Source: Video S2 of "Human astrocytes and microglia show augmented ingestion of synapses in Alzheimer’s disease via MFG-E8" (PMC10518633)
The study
The authors examine synaptic protein in astrocytes and microglia in human postmortem brain, then give synapse-enriched fractions from Alzheimer's or control brains to cultured human and mouse glia, and test what the protein MFG-E8 does in any uptake.

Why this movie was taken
It is part of the live uptake assay in cultured primary human fetal astrocytes. Synaptoneurosomes from human temporal cortex (BA38) were tagged with pHrodo-Red, a dye that reports material inside acidic phago-lysosomal compartments, and added to the cells. By file order this is the control-brain condition; Video S1 is the matching Alzheimer's condition and nothing in the frames tells them apart. Single panel: phase contrast in grey, pHrodo-Red signal in red. IncuCyte S3, 20x objective, stated interval 2 h; the printed clock runs from 0d 0h 17m to 2d 4h 17m. No scale bar.

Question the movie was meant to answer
Do human astrocytes take control-brain synaptoneurosomes into acidic compartments, and if so, when and where does the signal appear?

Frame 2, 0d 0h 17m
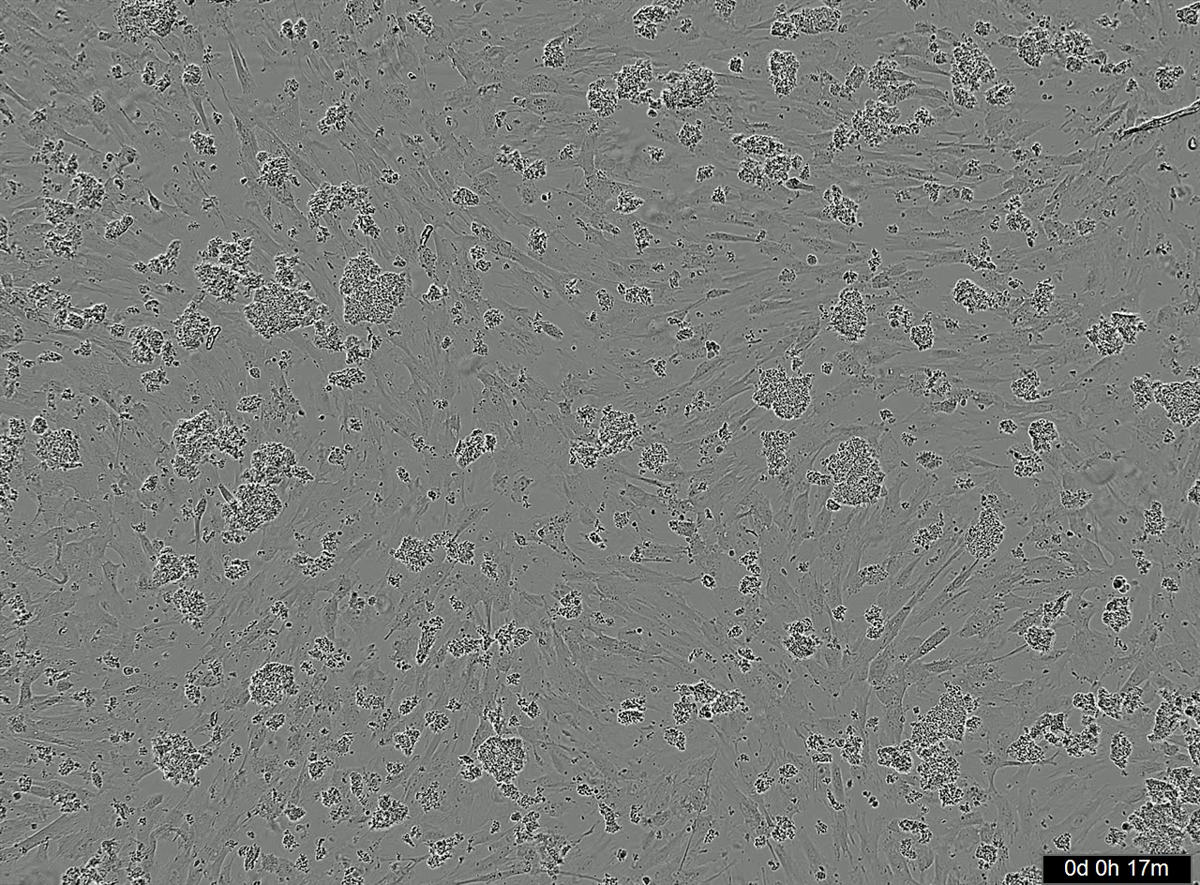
These primary human fetal astrocytes form a thin, nearly continuous sheet of flat, elongated cells, often aligned in parallel, with a few cell-free gaps between them. The sheet was almost bare at clock 0d 0h 0m, when granular material covered about 2% of it. Now phase-bright granular clumps and scattered particles rest on and between the cells and cover nearly a fifth. Their arrival within 17 minutes identifies them as the added preparation: mostly synaptoneurosomes, pinched-off and resealed synaptic endings that readily stick together, perhaps with other brain debris. Dead culture cells are an unlikely source.

In other work, astrocytes bind such material through surface receptors, often via bridging proteins that recognise exposed phosphatidylserine. They then wrap membrane around it by remodelling actin, and the resulting phagosome acidifies through its proton pump and by fusing with lysosomes. pHrodo-Red is only weakly fluorescent at neutral pH and brightens as pH falls, so it reports arrival in an acidic compartment rather than contact or binding. The experiment asks whether and when control-brain material gets there.

At 17 minutes the cargo is abundant and already touches many astrocytes, yet neither the clumps nor the cells show visible pHrodo signal. The material is therefore probably still outside the cells or in compartments not yet acidic enough to detect. This dark start gives a baseline: the large clumps do not visibly fluoresce merely by being present in the medium.

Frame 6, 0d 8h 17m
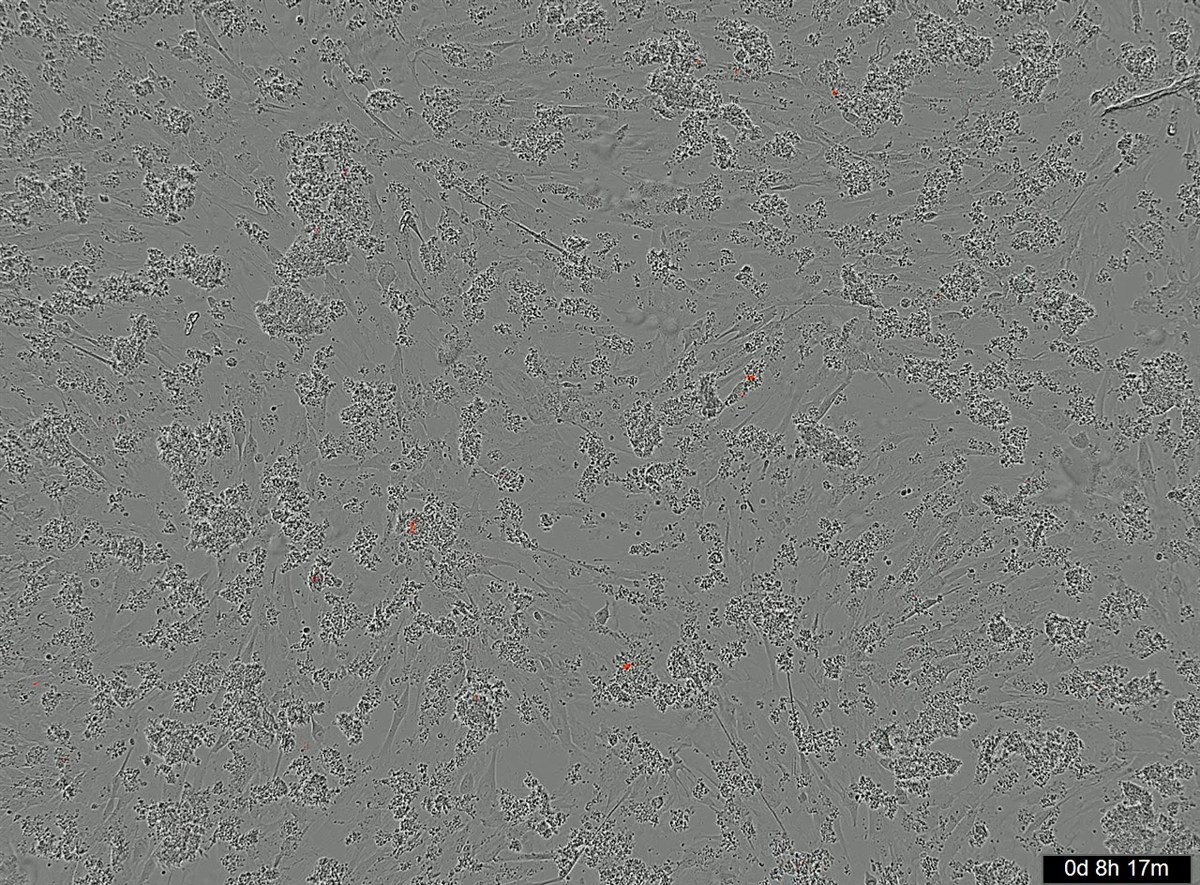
Cargo has begun reaching acidic compartments, but in only a few places. Faint pHrodo puncta are present by 2 h 17 min. More are visible by 4 to 6 h, when several stay in place between time points and some grow or brighten. That persistence suggests retained phagosomes or lysosomes still acidifying or receiving more cargo, rather than flicker. The lag of up to two hours fits the time needed for binding, engulfment and lysosome fusion.

The granular material spreads from about a fifth of the sheet to about a third by 2 h, probably as suspended synaptoneurosomes settle. It then draws in to about a quarter by 8 h, as loose particles become fewer and clumps remain, probably because particles stick together or the astrocytes below sweep them up. Nearly all of it stays dark, so cargo supply is unlikely to be limiting; engulfment or acidification probably is. The puncta lie beside or beneath clumps and along elongated astrocytes. Uptake by these cells is the likeliest reading, though overlying material hides cell borders. The imaged field shifts between 0 and 2 h and again before 8 h, so the fewer puncta now do not show signal loss.

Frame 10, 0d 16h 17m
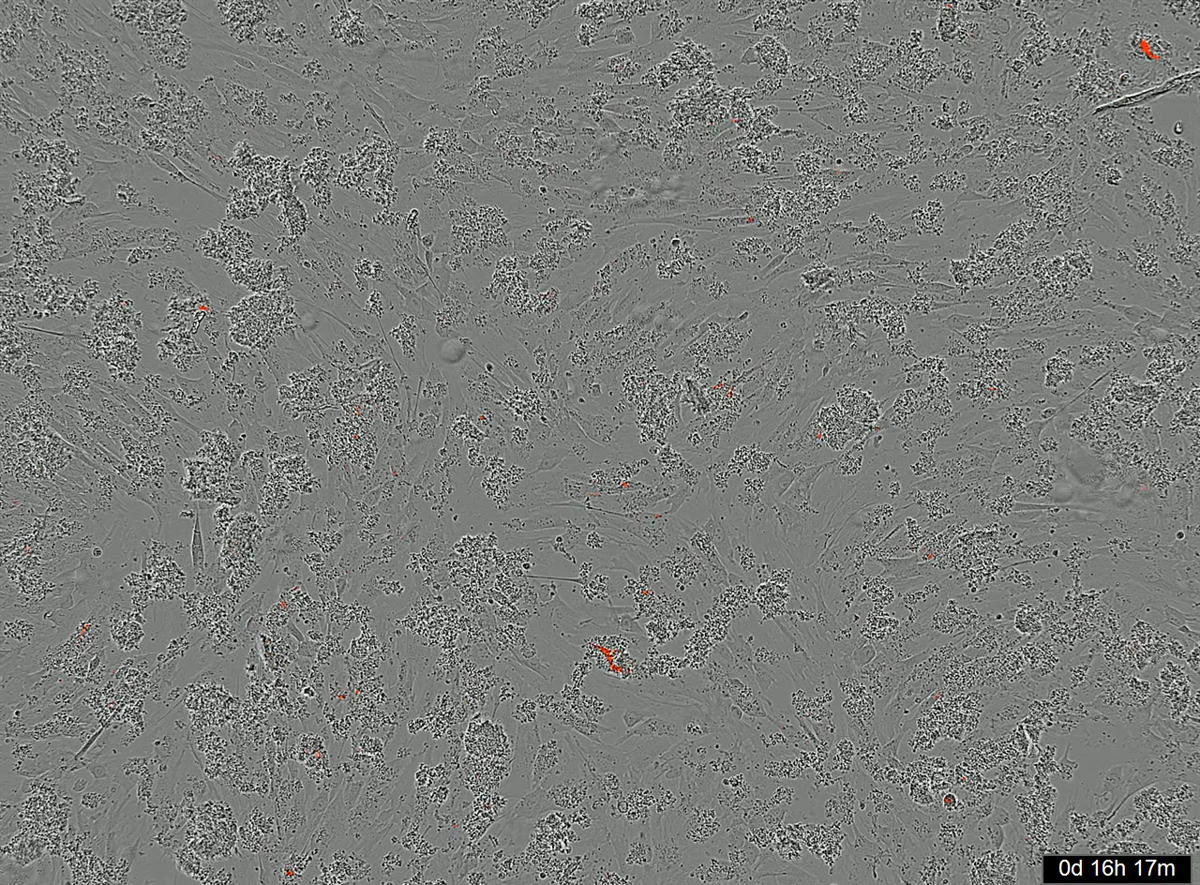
Delivery into acidic compartments is increasing and spreading to more of the culture, but unevenly. From 8 to 12 h signal remains sparse; by 14 to 16 h many more small pHrodo puncta lie along elongated astrocytes and beside clumps. The field holds nearly still here, so the gain is real. Slow recruitment of cells to engulfment, or gradual acidification of cargo taken up earlier, could explain it.

Two sites outpace the rest. One, already present at 8 h, grows into a large patch that changes shape and position; another brightens strongly from 12 h. Each is probably one cell packing cargo into many phagolysosomes. They could be unusually active astrocytes or contaminating microglia, which phase contrast cannot distinguish. A rounded body with signal may be a detached or dying cell.

The clumps also shift and regroup, probably tugged by moving astrocytes, yet most material stays dark, so acidified cargo remains a small fraction.

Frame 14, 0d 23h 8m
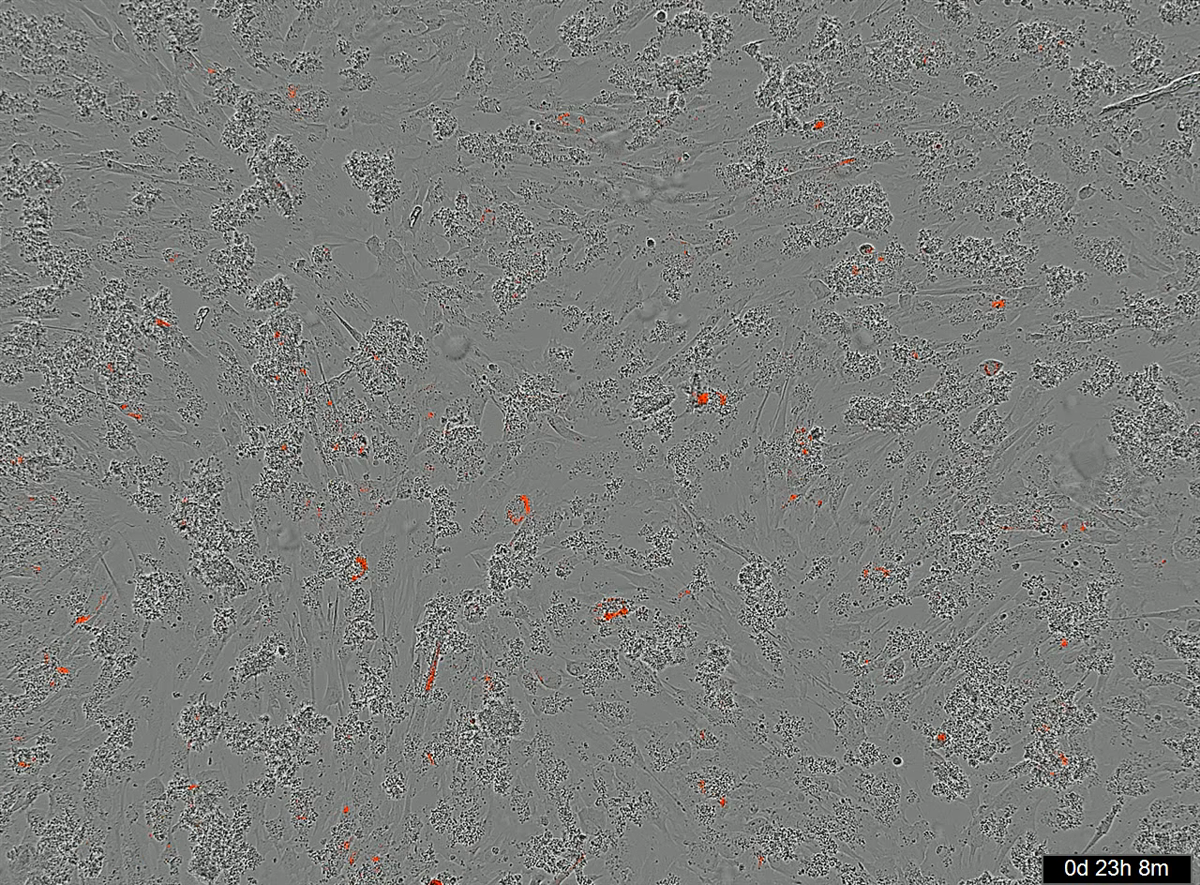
More astrocytes are now accumulating acidified synaptic material, and those already containing it are probably adding more. The pHrodo signal changes little from 16 to 18 h, then rises most clearly by 22 h across the sheet. It looks similar 51 minutes later, too short a gap to call a plateau.

Several sites have grown from puncta into crescents or partial rings around a dark centre, as expected if phagolysosomes gather beside a nucleus. In other cells, dynein carries maturing phagosomes inward along microtubules. One compact patch becomes a thin streak parallel to neighbouring astrocytes between 22 and 23 h, probably as its cell stretches or its organelles line up. Such shapes favour cargo inside cells over dye on clumps.

Strong signal at more sites weakens the earlier idea of two exceptional cells, though microglia remain possible. The bright site near the field edge is gone by 20 h, perhaps having moved out of view. Most clumped material remains dark.

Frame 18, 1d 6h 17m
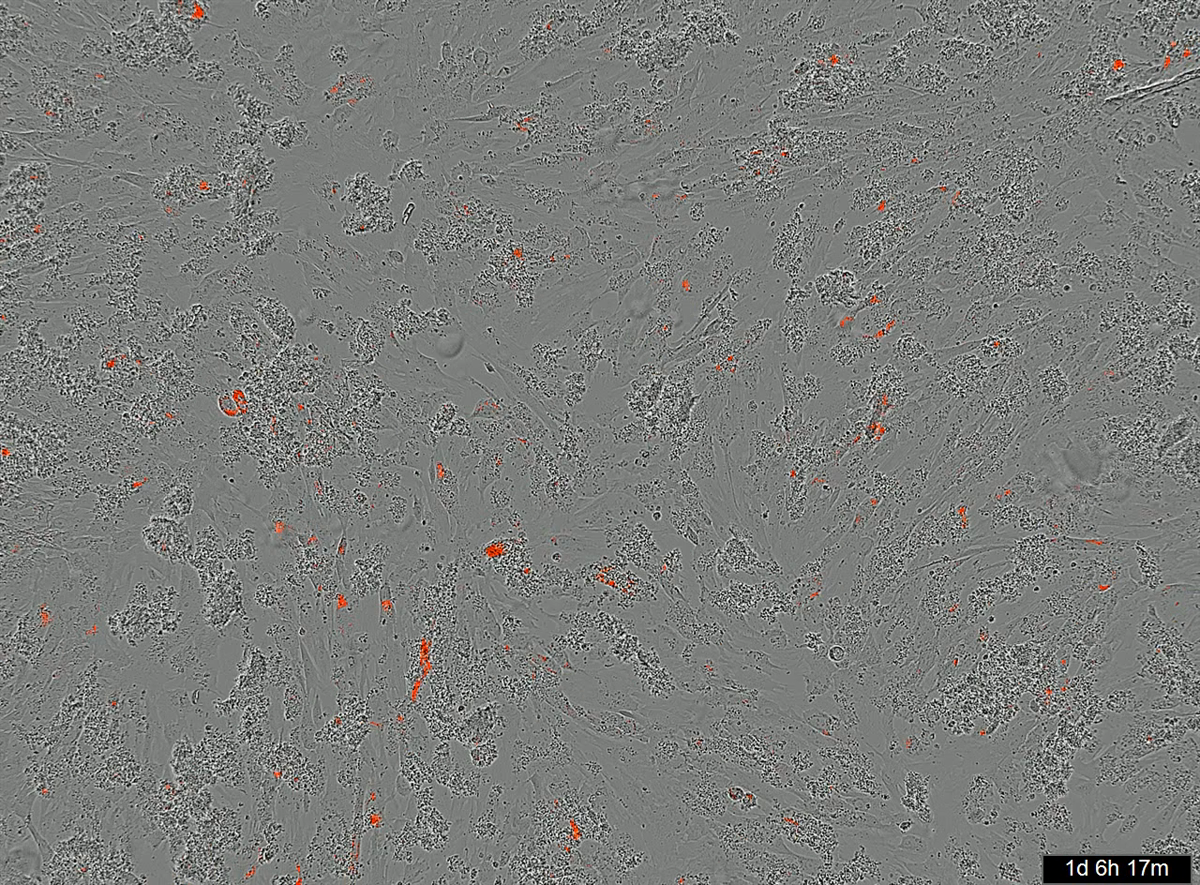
The astrocytes are still accumulating acidified synaptic material, so there was no plateau at 23 h. The pHrodo signal changes little by 24 h, then becomes stronger at more sites from 26 h, consistent with continued engulfment plus acidification of cargo already inside.

Established sites persist but rearrange within hours. One crescent condenses into a compact patch by 24 h and stays so; the central ring opens and closes, becomes irregular at 28 h and is a dense patch by 30 h. Phagolysosomes probably cluster, fuse or follow changes in cell shape, so a smaller outline need not mean degradation. A neighbouring signal approaches the thin streak, forms a V with it at 28 h, and a longer, beaded band remains by 30 h. Two cells' cargo may therefore contribute, which complicates the earlier one-cell reading.

A rounded body beside a clump shows large crescents by 30 h, where only a small punctum lay nearby before. It may be a rounded astrocyte, a dying cell or a microglial cell. Most clumped material remains dark.

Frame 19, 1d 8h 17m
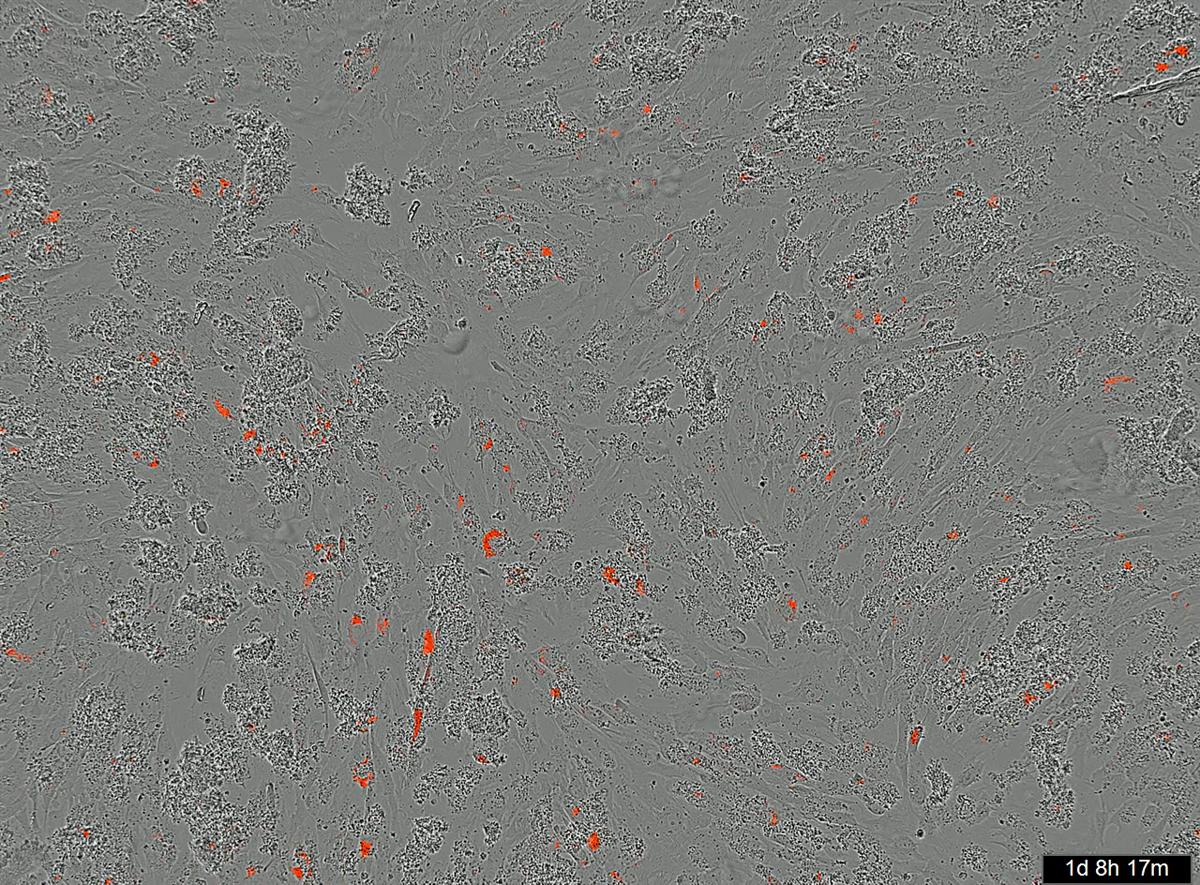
Over these two hours the astrocytes both accumulate acidified cargo and rearrange what they hold. The area with pHrodo signal grows by about 40%, with gains in every part of the sheet and more separate deposits. Engulfment or acidification is therefore still running ahead of loss, although a slightly sharper image may exaggerate the step. The dense central patch reopens into a crescent, and another patch nearby now arcs around a pale oval, probably a nucleus. Reversible packing and spreading like this fits phagolysosomes moving as the cell changes shape, and supports the earlier caution that a compact patch does not mean degradation.

The beaded band resolves into two dense bodies joined by faint signal. That favours two neighbouring cells drawing apart, although one stretched cell remains possible.

The rounded body with large crescents is gone. An elongated patch lies almost where it was, with smaller patches along the adjacent clump. The cell probably flattened again, perhaps after rounding to divide, which weakens the dying-cell reading, but the gap between frames leaves its identity uncertain. Clumps keep regrouping, and most of their material remains dark.

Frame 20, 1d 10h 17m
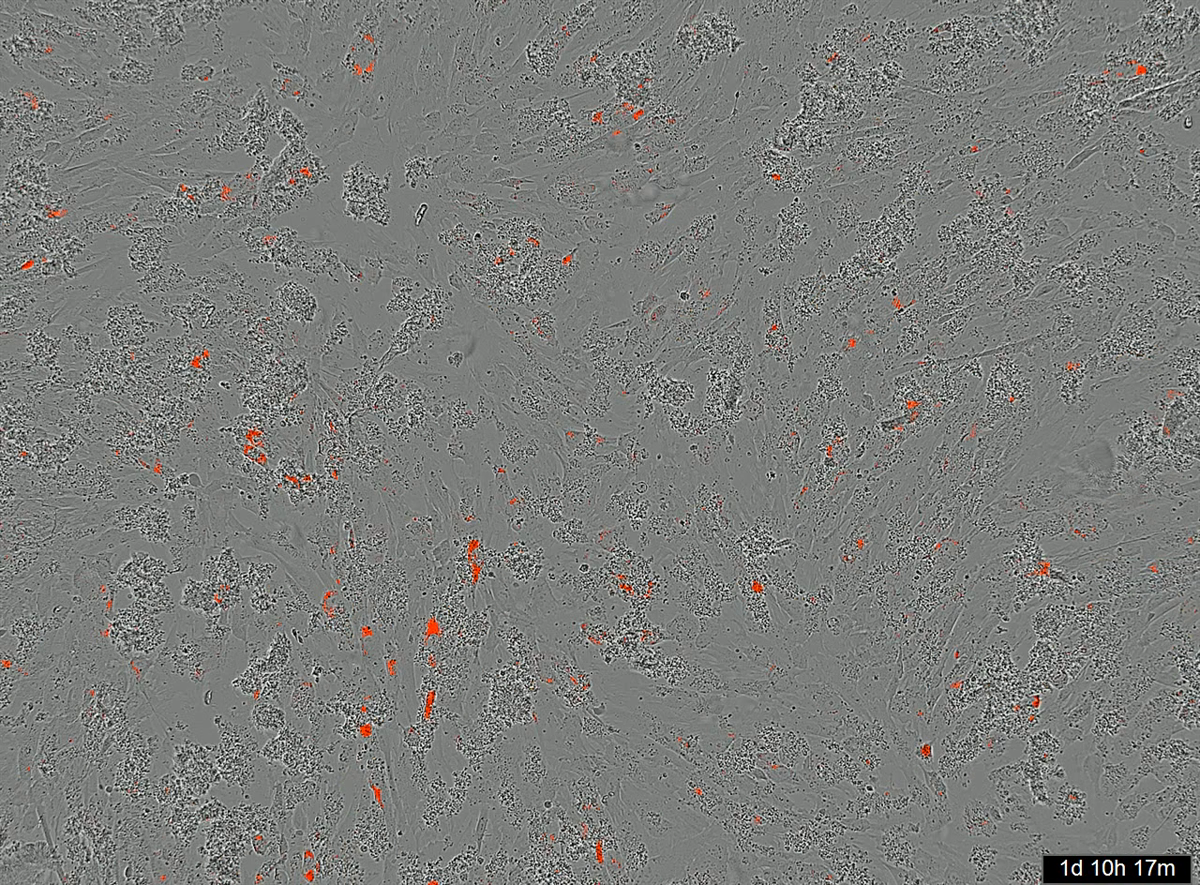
The astrocytes are still mainly moving and repacking acidified cargo rather than visibly adding to the total. Local gains, such as a small partial ring near the top of the sheet and a ragged patch at a clump on its right side, are offset by sites that fade or can no longer be matched.

The central crescent stretches into a two-lobed band along granular material. A patch to its lower left opens into an arc around a pale space, probably a nucleus. The two dense bodies shift together while their spacing barely changes, and a separate small patch now lies between them. This weakens my suggestion that they are drawing apart; they may be cells moving within a shared aligned strand.

Where the rounded body had been, the elongated patch is gone and two adjoining crescents lie lower on the clump. That cell may have moved back and merged its signal with its neighbours', or two cells may lie side by side; division remains unproven. Most clumped material is still dark.

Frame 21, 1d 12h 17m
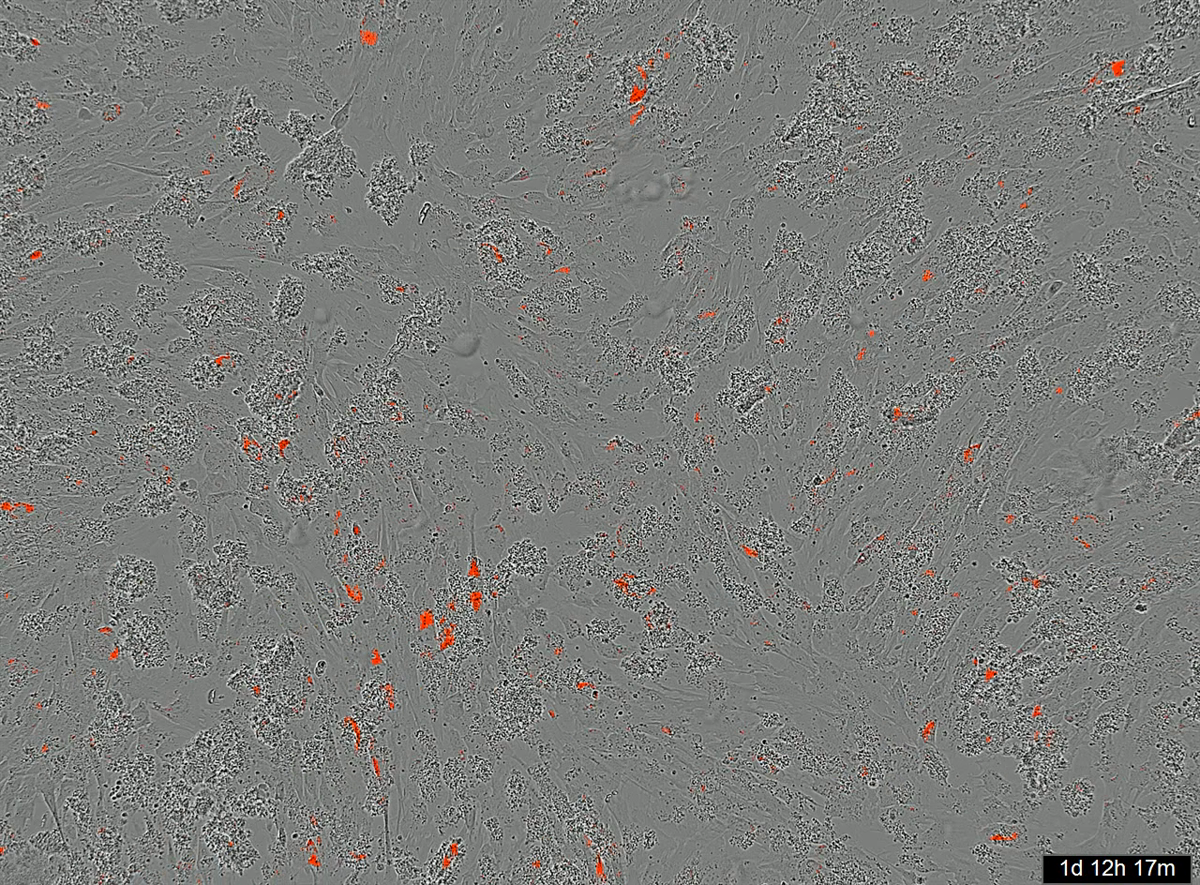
The astrocytes are adding to their acidified cargo while they relocate and reshape it: the area with pHrodo signal grows by about a fifth, and large deposits become more numerous, though not in every part of the sheet. The surrounding field is nearly still, so these movements are real. The central two-lobed band has become two separate dense bodies, either two cells parting or one cell's phagolysosomes splitting into two clusters.

Just below, the elongated lower body has left its place and a ragged patch now lies beside the upper one. It may have migrated up the aligned strand, or the small patch between them may have grown, so their stable spacing was temporary.

The two adjoining crescents on the clump have given way to a partial ring and a separate compact patch, which favours two neighbouring cells but does not show division. Near the top, the partial ring has become a compact patch, while signal along a nearby clump has enlarged, probably through further acidification or cells gathering there. The ragged patch at the right-hand clump has thinned. Most clumped material remains dark.

